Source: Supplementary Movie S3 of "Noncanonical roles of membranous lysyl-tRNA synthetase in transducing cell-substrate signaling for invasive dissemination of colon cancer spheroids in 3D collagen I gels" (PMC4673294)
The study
The authors embed spheroids of human colon cancer cells in 3D collagen I gels (2 mg/ml), change the level of lysyl-tRNA synthetase (KRS), and film the spheroids to test whether KRS affects how cells behave at the edge of a tumour-like mass.

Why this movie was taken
It belongs to a first set comparing HCT116 spheroids with different KRS levels: parental cells, several stable KRS-knockdown (shKRS) clones, and a KRS-overexpressing line. This one is probably shKRS clone 2-2 (otherwise 2-3). Single panel, greyscale transmitted light, no fluorescent marker; the textured background is the gel. Imaging began about 3 h after embedding. The printed clock runs from 00:00 to 001:06:00, read as day:hour:minute, so about 30 h. The stated frame interval ("every minute for 30 min") does not fit this clock, so the true interval is unsure. Scale bar 40 µm.

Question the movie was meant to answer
How do the shape, edge and position of a KRS-knockdown spheroid and its cells change over time in the gel?

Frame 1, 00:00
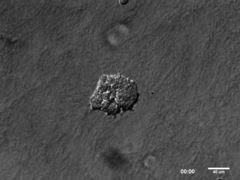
This colon cancer spheroid is a small cluster of HCT116 cells held together by cell-cell adhesions, probably E-cadherin together with P-cadherin, whose loss stops HCT116 cells forming spheroids (PMC5773514). It is surrounded by collagen I fibres that its outer cells can grip through integrins. Whether it stays compact or invades depends on the balance between that cohesion, actomyosin tension around the edge, and actin-driven protrusions that pull on the matrix; cells leave when traction and matrix remodelling win. KRS normally charges tRNA with lysine, but in other work a membrane pool stabilises the 67-kDa laminin receptor and promotes migration. Knocking it down tests whether edge cells need KRS to protrude, loosen their contacts and disseminate.

About 3 h after embedding, the spheroid is cohesive, with no cell visibly leaving it. It is about 90 µm across and still lobed, with clefts between bulging cells or cell groups, so it has probably not fully compacted. The margin is mostly smooth, but short spikes, only a few micrometres long, project from its lower edge. They could be filopodia or small blebs probing the gel; one still frame cannot separate these. A faint streak in the gel leads off one corner, perhaps fibres under tension, though the gel is grainy along similar directions elsewhere.

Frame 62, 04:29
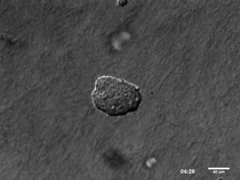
The spheroid is compacting: its cells are sealing against each other and its outer cells are withdrawing their protrusions instead of invading. The clefts between lobes largely close within about 1.5 h, though a focus shift may exaggerate this early change. The cluster briefly widens to about 100 µm, then draws in to about 92 µm. Cadherin contacts are probably enlarging while cortical actomyosin tightens the free surface.

By 00:59 the lower-edge spikes sit at pointed corners with scalloped margin between them, which suits gel-anchored protrusions better than blebs. Most are gone by 02:29, as is a tooth on the upper edge, so those grips were probably released. The streak off the corner stays just as distinct while that corner pulls in, and the gel beside the spheroid shifts by less than about 0.5 µm. The streak is therefore more likely part of the gel's own texture than a fibre these cells hold under tension.

After that, change is slow. The outline stays smooth but not round, and a small knob on one shoulder persists, perhaps a bleb or bulging cell. No cell visibly leaves. This fits cohesion outweighing traction, but linking it to KRS loss needs the parental movie.

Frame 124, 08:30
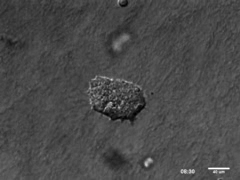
The spheroid has switched from tightening to gripping and spreading: its edge cells are pushing protrusions into the collagen again while staying joined. The spreading begins before the spikes: from about 05:00 the outline slowly enlarges, by about 8% in area by 06:30, as the left-hand notch fills in. Until then the margin stays mostly smooth, with only brief small points on the left flank and lower edge. Then a spike up to about 10 µm long appears on the lower edge by 07:00, and several stand there by 07:29. By 08:30 they have broader bases with scalloped margin between them, and finer teeth roughen the opposite edges.

Meanwhile the cluster widens from about 97 to 108 µm, mostly within an hour, too fast for cell division alone. Its surface also turns more granular, so cells are probably flattening outward as actin protrusions anchor through integrins and pull, although a focus change could add texture.

The earlier withdrawal was therefore temporary, and this knockdown spheroid can still protrude. No cell visibly detaches, so cell-cell contacts still hold.

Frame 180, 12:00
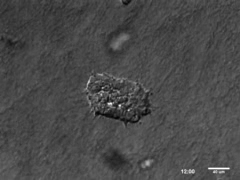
The spheroid keeps spreading as a joined sheet-like mass, with edge cells repeatedly extending and withdrawing protrusions. It widens from about 108 to 123 µm, with most of the gain before 11:30. On the right flank the margin closes on a small speck that barely moves, so these cells are advancing rather than simply hauling the gel inward, if that speck is embedded in the collagen.

Individual grips are short-lived. The lower-edge spikes seen at 08:30 are largely gone within half an hour. A single spike, roughly 15 µm long, stands there by 10:30, then shortens onto a broader base, while fine spikes multiply on the right flank. This fits actin protrusions attaching, pulling and releasing, with some spread retained.

Rounded cell contours emerge from the granular surface, probably through flattening and rearrangement, or a focus change. One rounded profile bulges at the lower right edge by 12:00. It could be a cell loosening or rounding for mitosis, but it remains attached, so cohesion still holds.

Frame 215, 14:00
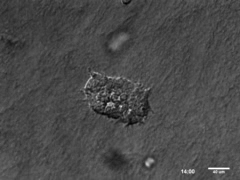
The spheroid has nearly stopped widening, gaining only a few micrometres to reach about 125 µm, while its edge cells keep changing where they grip the collagen. The rounded profile at the lower right edge is no longer distinct by 12:30 and no cell leaves there, so it was probably a bulging cell drawn back into the mass rather than one escaping. Several short spikes replace the single one on the lower edge by 13:00, while the lower left corner loses its points and rounds off.

At the upper left corner, a protrusion appears by 12:30 and persists, making it a longer-lived grip than most. By 14:00 the right flank has pulled into a concave arc between two pointed corners, as expected if actomyosin tightens the free edge between integrin-anchored points.

Rounded contours sharpen in the middle, perhaps from cell rearrangement or rounding, though focus could contribute. Traction therefore reshapes the margin without visibly breaking cell-cell contacts.

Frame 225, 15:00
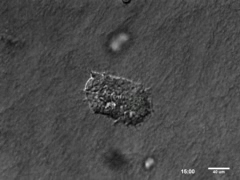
The spheroid is advancing its margin between existing grips, so an edge that had been pulled inward now bulges out. At 14:30 the right flank is still concave between its two pointed corners. By 15:00 it has filled in by several micrometres, while those corners stay almost in place. The tips therefore probably held on to collagen while the cells between them pushed out with actin protrusions, or the tension along that edge relaxed. Overall length barely changes, reaching roughly 128 µm, so this is local filling rather than renewed spreading.

Elsewhere grips keep turning over. A second point joins the upper left protrusion by 14:30, but both are smaller by 15:00 and the upper edge has straightened. A spike about 10 µm long now stands on the lower edge.

The rounded contours in the middle have lost definition, which weakens the case for lasting rearrangement there and suggests transient rounding or focus. No cell visibly separates, so cohesion still holds.

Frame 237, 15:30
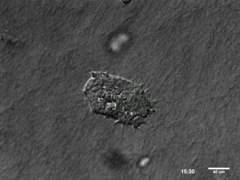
The spheroid's cells are probing the collagen more strongly at the right end and lower edge, while the opposite flank tightens. By 15:30 a hair-thin spike, roughly 15 µm long, reaches straight out from the lower edge, and another extends from the right flank. Both are new since 15:00 and are thin and straight, which suits actin-bundled filopodia, or collagen fibres pulled taut at their tips, better than blebs.

The lower right margin has also advanced a few micrometres and broken into sharp points with concave arcs between them, as expected if integrin-anchored tips hold while actomyosin draws in the edge between them. The lower left flank has flattened slightly inward and lost its fine teeth, so grips there were probably released. This lopsided activity could be the start of a leading end, but one half-hour step cannot show that.

Rounded contours inside have shifted, perhaps through rearrangement or focus. No cell visibly detaches, so cohesion still holds despite renewed protrusion.

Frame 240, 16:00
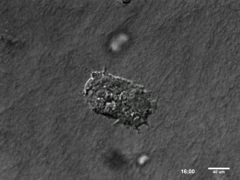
The spheroid's edge cells are swapping grips around the whole margin instead of committing to one direction. The hair-thin spike on the lower edge is gone by 16:00, so it was a brief probe, while a new one, roughly 12 µm long, stands on the upper edge near the upper left corner. That weakens my suggestion of a leading end at the right.

Some grips last longer. The lower right points persist, and one has lengthened by several micrometres with a slightly branched tip, as if actin protrusions were following collagen fibres. Next to the right-flank spike, a faint line now runs roughly parallel to the margin, perhaps the edge of a thin lamellipodium or a displaced fibre. The upper right shoulder has smoothed, probably as its fine teeth withdrew.

Rounded contours inside are clearer again; this repeated coming and going suits cell shifting or focus more than lasting rearrangement. Overall length barely changes and no cell detaches, so traction still does not overcome cohesion.

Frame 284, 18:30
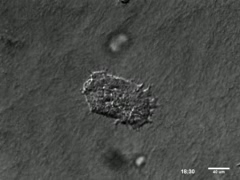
The spheroid is becoming lopsided: the cells at its right end keep building grips on the collagen, while the left end smooths and draws taut. The upper right shoulder roughens by 16:30 and carries two stout spikes, about 10 µm long, by 18:00 that still stand at 18:30. Several more fringe the right flank, so actin protrusions there are probably being reinforced by integrin adhesions as well as replaced. This revives the idea of a leading end, which I set aside at 16:00.

Opposite, a thin rim appears along the lower left flank by 16:30, bowed at first, then nearly straight between two corners by 17:30. That suits a thin spreading edge pulled tight by actomyosin. The tall spike on the upper edge is mostly withdrawn by 16:30.

Rounded contours inside give way to finer texture, perhaps through flattening or focus. The mass lengthens by only about 5 µm over these 2.5 h, and both ends edge outward, so this is uneven gripping with slow spreading and no net migration. No cell visibly detaches.

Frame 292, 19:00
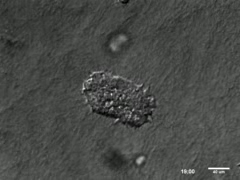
The cells at the right end are consolidating, trading fine probes for broader margin while keeping a few established grips. The slender spikes on the middle of the right flank have mostly shortened, by roughly 5 µm, into a blunter lobe. Probably some filopodia retracted while the cell edge filled in between their bases, as at 15:00. At the lower right corner a smooth, triangular web now stands where there was a narrow spike, which suits a small lamellipodium spreading along an anchored protrusion.

The two upper right spikes and the one on the lower edge persist. The outer upper right spike has thinned, so it may be losing its hold. This supports reinforced grips at this end, but not a steadily advancing leader.

The taut rim on the lower left flank has become broken and uneven, perhaps through partial release. Rounded contours return across the interior, so the flattening suggested at 18:30 was transient or a focus effect. No cell detaches.

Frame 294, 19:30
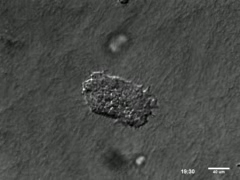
The cells at the right end are releasing some grips and strengthening others, so even the sturdier protrusions there last only hours. The triangular web at the lower right corner is gone by 19:30, leaving a smooth, rounded edge, so that small lamellipodium probably collapsed before it could hold new ground. Just above it, a small faint fan with a fine spike now stands on the flank, and the lobe higher up has pushed out about 4 µm. The margin between these lobes is more deeply indented, as expected if actomyosin draws in the stretches between held points.

The long-lived spike on the lower edge has shrunk to a faint stub, and the inner upper right spike has lost its tip. The outer one, which I thought was losing its hold at 19:00, is instead stouter and still about 10 µm long.

Rounded contours inside give way to finer texture again, perhaps through focus. No cell detaches and overall length barely changes, so cohesion still holds.

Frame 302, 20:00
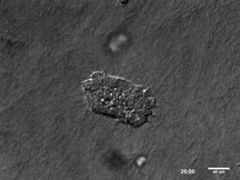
The spheroid is smoothing its margin at the right end, while the left end draws tighter. By 20:00 the inner upper right spike has flattened into a nearly straight shoulder. The outer spike beside it is slightly shorter but still about 12 µm long, so that grip is holding. The deep indent below the right-flank lobe has become shallower. As at 15:00, edge cells there probably pushed forward between the held points, or tension eased. The fine spike just below that lobe is now clearer and forked at its tip, perhaps following collagen fibres, so probing continues.

At the upper left, the blunt, toothed corner has become a sharp point, and the flank below it has pulled in by a few micrometres to a straighter line. This suggests that lower grips released while actomyosin tightened the edge beneath one remaining anchor.

Overall length barely changes and no cell detaches, so grip turnover is still remodelling the edge without dispersing it.

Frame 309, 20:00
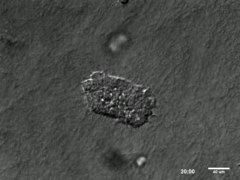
The spheroid shows no change here, because the clock still reads 20:00 and this is the same time point held on screen. The unchanged margin, spikes and interior contours are therefore not evidence that its edge cells paused or that their grips became stable.

The hold does fit images taken about every half hour, which limits what can be said about protrusions. In other cells, filopodia often extend and retract within minutes, so many probes here could come and go unseen. Where I called a spike persistent or long-lived, it may instead have been lost and rebuilt at the same site, perhaps along the same collagen fibre. Slower behaviour, such as the spread from about 90 to nearly 140 µm with no visible cell detachment, is much less affected by this gap.

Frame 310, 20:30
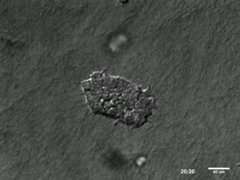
The cells at the right end have drawn back part of the margin beside their upper right grip. The outer upper right spike has become a curved horn, standing roughly 12 µm clear of the margin. Between it and the right-flank lobe, granular cell mass gives way to a smooth area about 20 µm wide, bounded inside by a sharp dark curve. This could be gel showing in a notch where edge cells drew back and locally loosened their contacts, or a thin lamellipodium with the horn as its upturned edge; one frame cannot separate these.

Grips are renewing elsewhere. A spike about 10 µm long stands at the faint stub on the lower edge, supporting repeated probing at one site. The rounded lower right margin has become toothed, and a short spike rises from the upper left edge. Overall length barely changes and no cell detaches, so any loosening remains local.

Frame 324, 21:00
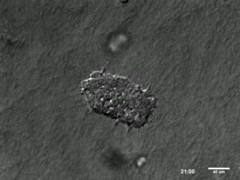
The cells at the right end have closed the local opening seen at 20:30, so any loosening there was brief. Granular cell mass now runs continuously from the base of the horn to the right-flank lobe, and the sharp dark curve is gone. Cells probably pushed back into a notch and re-formed contacts, although a thin lamellipodium filling with cell body could look the same. The horn still projects in the same place but is straighter, as if it were under tension or following a collagen fibre.

Probing has strengthened elsewhere. The short spike on the upper left edge has roughly doubled to about 20 µm, with a hair-thin outer part that suits a filopodium or a taut fibre. A new spike about 10 µm long points down from the lower right edge, while the fine spikes on the right flank have shortened. At the upper left corner, a smooth rim now borders the granular mass, perhaps a thin spreading edge.

Overall length barely changes and no cell detaches, so the mass can reseal while its edge keeps gripping.

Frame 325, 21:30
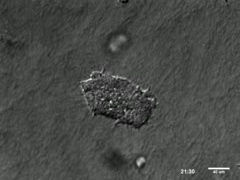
The cells at the left end are now spreading and pulling their edge taut, while the lower right margin quiets. At the lower left, granular cell mass has advanced about 10 µm to a new pointed corner, and the flank above it runs nearly straight to a sharpened upper left corner. Both corners are probably anchored through integrins, with actomyosin tightening the edge between them. The smooth rim seen at the upper left at 21:00 is now largely covered by granular mass, consistent with cell body filling a thin spreading edge.

The teeth and downward spike at the lower right have mostly withdrawn, leaving a straighter edge. The horn has also shortened by a few micrometres, but the other lower-edge spike has lengthened to about 15 µm.

The mass now spans about 140 µm, against roughly 128 µm at 15:00. That gain of under 2 µm per hour is too slow to show between half-hourly images, so the cells are still spreading while their grips turn over much faster. No cell detaches.

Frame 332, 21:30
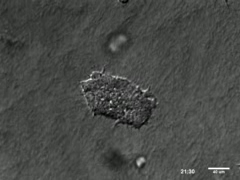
The spheroid shows no biological change here, because the clock stays at 21:30 and the same time point is held on screen. The straight left flank, its two corner points, the horn and the lower-edge spike all keep the same shape and position, but this says nothing about how long those grips or the tension between them last. The slight flicker in the gel is no larger than image noise, so it is not evidence of cells pulling on collagen fibres.

The held view does show a small, rounded, bright-edged outline still bulging beside the upper left corner, next to the spike on the upper edge. It could be a thin spreading edge folded over, a bleb or part of a bulging cell, and only the next time point can help separate these. It remains joined to the mass, so it is not a cell escaping.

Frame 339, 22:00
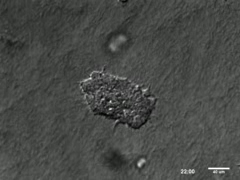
The spheroid's left end is easing the taut edge it had drawn by 21:30, while its lower right end rounds up. A shallow notch now breaks the straight left flank just below the upper left corner. Beneath it lies a smoother, thin-edged patch with faint fine hairs outside, perhaps a flattened cell edge or lamellipodium sending out filopodia. The lower left point has blunted, so that anchor was probably released and tension along the flank fell.

At the lower right, a rounded lobe stands out beside a new indentation in the lower edge, which suits a cell or cell group bulging as neighbouring margin draws in. The curved spike beside it has lengthened by a few micrometres, while the horn has thinned and the right-flank teeth have mostly withdrawn.

The rounded outline at the upper left remains, making a single short-lived bleb less likely. Length is still about 140 µm and no cell detaches.

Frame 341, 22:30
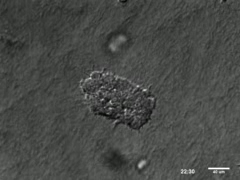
The spheroid's left end is loosening from a taut edge into bulging lobes, while fine probing resumes around the margin. The notch below the upper left corner has deepened and the corner above it has rounded, as expected if anchors let go and cells there rounded under their own cortical tension. The bright-edged outline beside it is now a clearer, rounded profile, favouring a bulging cell over a folded thin edge.

The smooth patch below the notch has lost its crisp border and become ragged, with more faint hairs outside. These could be filopodia, or retraction fibres left as a lamellipodium pulled back; the lack of clear advance slightly favours withdrawal.

At the lower right, the smooth lobe has gained a short spike at its tip and small teeth along its flank, so edge cells there are probing again. The curved lower-edge spike has shortened by a few micrometres. Length stays near 140 µm and no cell detaches, so cell-cell contacts still hold.

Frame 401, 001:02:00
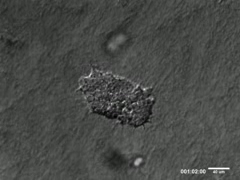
The spheroid is cycling its edge between tension and release, with little net gain. On the left, the loosening seen at 22:30 reverses: a spike rises from the upper left corner by 23:00, a thin rim spans the notch by 23:30, and the flank is nearly straight by 24:30. By 25:00 it is broken again, and at 26:00 a short spike points outward from it. Probably a spreading edge bridged two integrin anchors, actomyosin pulled it taut, and part of the hold then failed.

The rounded profile at the upper left also gives way to a stout, peaked spike between concave arcs, so a bulging cell there was probably drawn into a gripping edge. On the lower edge, a tapered protrusion about 15 µm long stands at 25:30 but collapses to fine spikes by 26:00, suggesting cell body briefly followed a grip outward. Just inside it, rounded profiles and a dark indentation begin to set the right end off from the rest, so cells there may be bulging or partly separating.

The mass creeps up only a few micrometres, to about 145 µm, mostly at its left end, and no cell detaches. Spreading has nearly stalled while cohesion holds.

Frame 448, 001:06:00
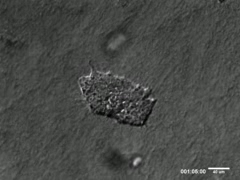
The right end is drawing taut as its scattered probes give way to a tense edge. The teeth there thin out by 28:30, and by the last image at 29:00 the flank runs nearly straight between two sharp corners. As on the left, actomyosin probably tightens the edge between integrin anchors. The left flank loses its outward spike by 26:30, becomes ragged again around 28:00, then ends straight with a thin rim.

One grip bucks the turnover: the upper left spike lengthens to about 20-25 µm by 27:00 and appears at every later time point, though it may be rebuilt between images.

Inside, a furrow deepens until it sets off most of the right end by 27:30, then fades, leaving a short cleft at the upper right margin. Cells there may have briefly loosened or bulged before resealing. A rounded profile, about 15 µm across, stands near the lower edge until 28:30; mitotic rounding is possible, but no division is visible.

The mass ends near 145 µm, no larger than at 26:00, with no cell visibly detached. This knockdown spheroid spreads and probes without disseminating. In what is probably the study's parental movie, single cells lie outside the spheroid by about 25 h, so the contrast fits KRS loss, though one spheroid of each cannot prove it.

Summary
This HCT116 spheroid behaves as one adhesive, contractile tissue. Cell-cell contacts, probably cadherin-based, hold the mass together. Actin protrusions at the edge probably grip collagen, and actomyosin pulls the margin taut between grips. None of these molecules was labelled, and the gel beside the mass shifts by less than about 1 µm, so any pulling on it is weak or very local.

From 00:00 to 04:29 the cells sealed their clefts and withdrew most spikes. From about 05:00 the outline slowly enlarged again, and between 06:30 and 08:30 protrusions returned and the mass widened quickly, reaching about 123 µm by 12:00. Widening then slowed, from about 128 µm at 15:00 to 140 µm at 21:30 and 145 µm by 26:00, where it stayed until the end at 29:00. Projected area grew by about 80-85%, almost all of it along one axis, probably mainly by flattening and spreading, with growth possibly contributing.

From 12:00 on, edge cells kept replacing grips. Margins filled in, drew taut, bulged and retightened, and an apparent opening at 20:30 was gone by 21:00. By 29:00 both ends were nearly straight between pointed corners, and no cell had visibly detached.

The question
The movie largely answers the question. It clearly describes shape, edge and position: a compact, lobed spheroid (00:00) becomes an elongated, angular sheet-like mass (15:00, 21:30, 29:00). Its edge keeps making and losing short protrusions, as the changed spikes at 19:30 and 21:30 show. Its centre ends less than 10 µm from where it began, so it spreads without net migration.

Individual cells are harder to follow, because their borders are indistinct and focus varies. Half-hourly sampling also misses fast protrusions. No cell visibly leaves. In the paper's other movies, matched to their legends by file order, the parental and KRS-overexpressing spheroids send out strands and lose single cells by about 25 h. Another knockdown clone stays round and smooth for the same time, with no cell leaving. The contrast supports a role for KRS in dissemination, but those invading spheroids were larger and each condition is one field, so size and chance variation remain possible.

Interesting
First, the mass stopped compacting only after about 4.5 h of imaging and spread fast only from about 6.5 h. Cells may first need to compact, then build integrin adhesions or condition the collagen. I am fairly sure of the delay, not its cause. Imaging from embedding, with integrin blockade or myosin inhibition, would test this.

Second, the mass lengthened from upper left to lower right, roughly across the apparent gel grain. The right end advanced more until 12:00 and the left end more after that. Its early shape or a few strong anchors may set this axis more than fibre direction. The elongation is clear, but oblique-contrast optics may create the grain. Collagen reflection imaging in aligned and random gels would test this.

Third, a small bright body below the spheroid moved about 25 µm sideways by 29:00, most of it between 15:00 and 17:00, while a nearby dark patch stayed put. If it is a lone cell, knockdown cells may still be able to move, with cohesion limiting dispersal. Its identity is uncertain. Labelling nuclei and tracking single cells, with and without cadherin blockade, would test this.

